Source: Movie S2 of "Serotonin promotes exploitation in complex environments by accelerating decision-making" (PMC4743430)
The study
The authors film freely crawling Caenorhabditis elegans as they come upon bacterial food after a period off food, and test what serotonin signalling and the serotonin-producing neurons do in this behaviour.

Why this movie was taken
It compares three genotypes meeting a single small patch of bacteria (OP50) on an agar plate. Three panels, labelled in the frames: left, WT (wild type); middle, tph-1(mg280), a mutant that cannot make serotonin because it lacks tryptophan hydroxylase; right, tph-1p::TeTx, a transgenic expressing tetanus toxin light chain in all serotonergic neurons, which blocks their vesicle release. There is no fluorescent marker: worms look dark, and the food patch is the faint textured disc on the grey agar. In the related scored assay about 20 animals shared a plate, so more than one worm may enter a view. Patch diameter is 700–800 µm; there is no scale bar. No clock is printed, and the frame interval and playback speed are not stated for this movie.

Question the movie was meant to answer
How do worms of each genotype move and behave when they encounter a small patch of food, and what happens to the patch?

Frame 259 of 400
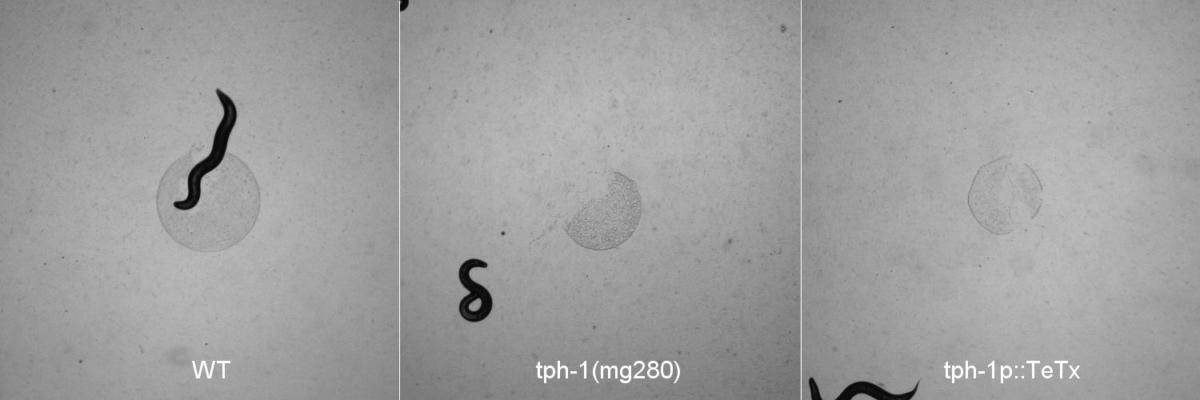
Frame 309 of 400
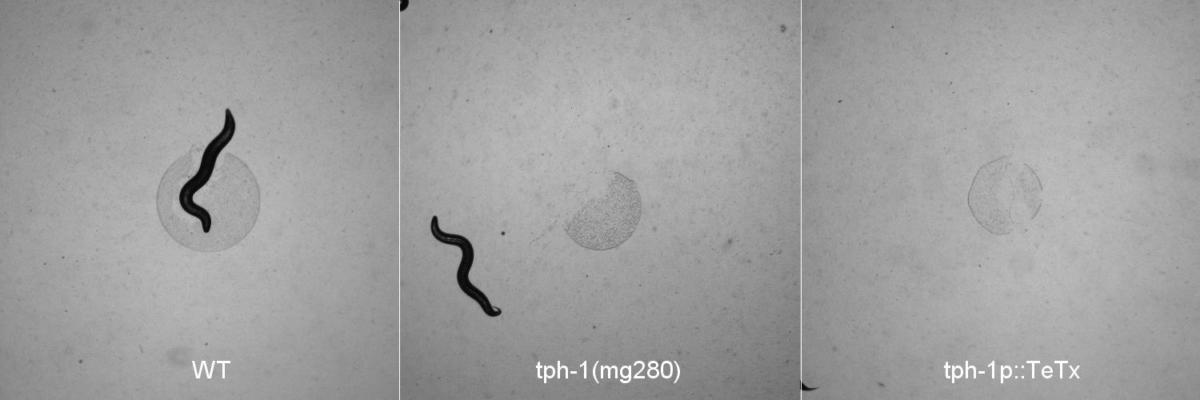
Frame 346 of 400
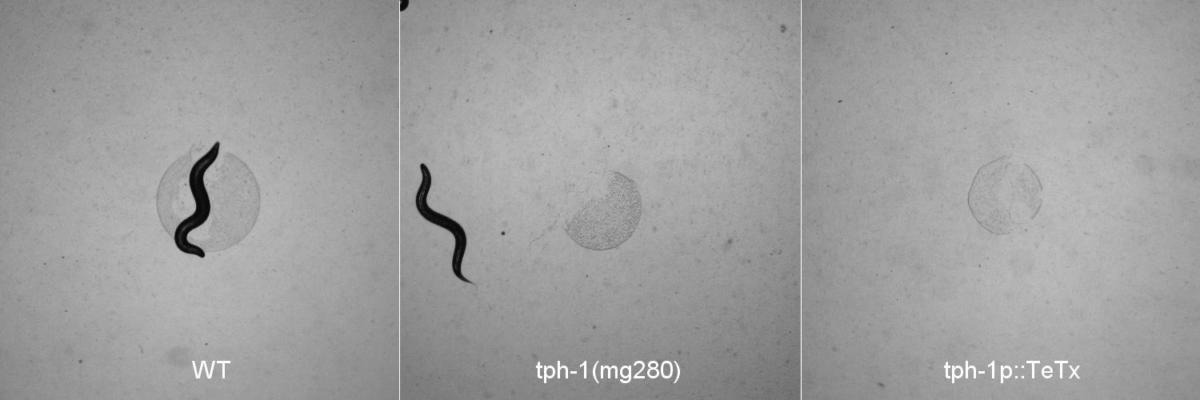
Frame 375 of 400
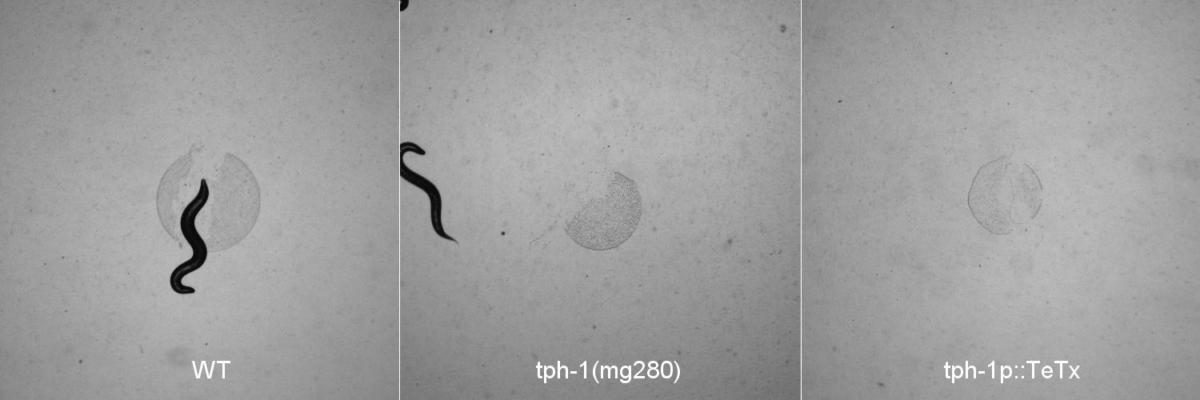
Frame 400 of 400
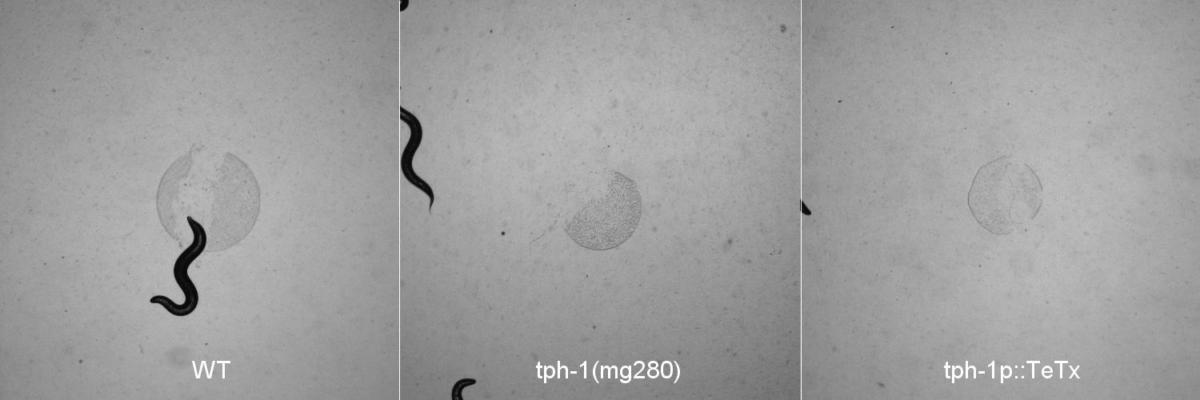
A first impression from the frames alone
The brake lets go while the wild-type head is still in uneaten bacteria, before food contact is lost. Frames: the tail hardly moves up to about frame 320, then starts to advance steadily. The nose is then inside intact lawn and nearing the far rim, which it reaches around 343-346. Large uneaten areas remain on both sides. Speed keeps rising to about 60% of approach speed by frame 375. Inference: the release is not explained by loss of food contact or by emptying of the patch. It could be decay of the serotonin signal, a spontaneous dwelling-to-roaming switch, or sensing of the nearby edge. In the study's NSM movie the calcium signal falls while the worm is still on food, which would fit decay, but the unstated frame interval prevents aligning the two.

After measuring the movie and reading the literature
Worm speeds up just before leaving its food
In the single exit filmed, a wild-type worm that had crept through a tiny patch of bacteria began speeding up while its nose was still in uneaten bacteria, shortly before crossing the far edge, which resembles the speed-up before leaving food already published for larger patches.

This rests on one exit by one wild-type worm. Replication and cause could not be tested: both mutants in the movie never slow, and movie S3, at about 10 s per step, shows a raised last step on the patch in only 1 of 4 clean exits.

A wild-type worm meets a small patch, nearly halts, creeps through it for about 280 frames, then speeds up and leaves by the far side. Did the speed-up start before food was lost? It did. Approach was 2.27 px/frame and dwelling 0.39, never above 0.79. Creep increased from frame 286 within that range; a sustained rise began near frame 319 (95% interval 315-323). The nose was then about 0.1 mm inside the rim. Lawn just ahead of it was as dark as intact lawn and unchanged since the start, unlike the cleared track. The nose first reached the rim at about 328-331, earlier than the first reader said, at half of approach speed, and was out for good from about 346. The lead is 5-16 frames, perhaps 1-11 s. About half of the total rise came as or after the nose first left.

So losing food at the nose does not explain the onset, and neither does an empty patch, though food loss may add to the later rise. Closeness to the rim alone is not enough: in two earlier spells near the rim no release followed. The serotonin-decay idea is undecided and weakly placed, because tph-1 mutants keep the acceleration before leaving.

The best reading is ordinary food leaving. In 1,586 wild-type animals on about 3 mm lawns, leaving is preceded by acceleration from about 30 s beforehand and head pokes by about 3 s of rising speed (PMC10752585). A serious rival is in the source paper. Its Fig. 7a,b shows mean wild-type speed on a large lawn climbing back from about 20 to 40 µm/s within about 40 s, with smaller bumps in Figs 1b and 2a. A worm recovering in that way would simply run out of so short a patch. Speed here went further, to 74% of approach.

The source paper therefore plots part of this, recovery on food, but in what I read it never aligns speed to leaving. What is left as new is a single example on a smaller patch after food deprivation. The observation stands with corrected timing; the inference about food loss stands for the onset only; what sets the moment of release is unknown.

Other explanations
1. Partial recovery of speed after the arrival stop, with the worm then simply running out of a patch shorter than itself (about 25%). For: on large lawns wild-type mean speed climbs from about 20 to about 40 µm/s within about 40 s in Fig. 7a,b (n=270) and has a smaller bump around 30 s in Figs 1b and 2a; creep here rises from frame 286. Against: Fig. 1b returns to 10-15 µm/s, and this worm reached 50% of approach at the rim and 74% after.
2. Sensing the nearby edge or lawn density (about 35% as a contributor, can coexist). For: onset about 0.1 mm from the rim. Against: in two earlier spells with the nose within 17 px of the rim (frames 86-132, after a reversal at the entry rim; 258-274) no release followed, 0 of 2.
3. Serotonin decay (about 15% as main cause). For: the paper's mean NSM signal falls over tens of seconds on food, when Fig. 7 speed recovers. Against: slow speed persists in Fig. 1b to 200 s as NSM falls; tph-1 mutants keep pre-leaving acceleration. My S5 trace jumps between bright spots and is not relied on.
4. Artefact (about 5%): no repeated frames and three speed measures agree, but a change of frame interval cannot be excluded.
5. Loss of food contact: rejected for onset, but about half of the total rise comes as or after the nose first leaves, so it may contribute later.

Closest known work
Nearest: PMC10752585 (eLife 2023; opened). Same: wild-type worms accelerate on food just before leaving or poking the head out (1,586 animals). Differs: about 3 mm lawns and averages of many events. What is left as new is only one example on a sub-millimetre patch after food deprivation.
PMC12422737 (eLife 2025; opened by keyword): small patches, slowing at entry, speed against edge distance; no exit-aligned speed in passages read.
PMC4743430 (source; opened): arrival-aligned speed and its partial recovery on food.

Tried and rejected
Frame interval: speed suggests about 5-6 frames/s, slowdown time constant (2.35 frames, a check, against 1.73 s) about 1.4, so the lead is roughly 1-11 s and the stay 50-200 s; alignment with NSM is not possible.
S3 as replicate: too coarse, 1 of 4 exits with a raised last step (a check returned nothing).
Mutants as controls: no slowdown to release.
Broken stick from frame 260 puts the onset at 286; that creep is inside the dwell range, but it means the start is gradual under that model.
NSM brightest-spot trace from S5: spot position jumps, not used.

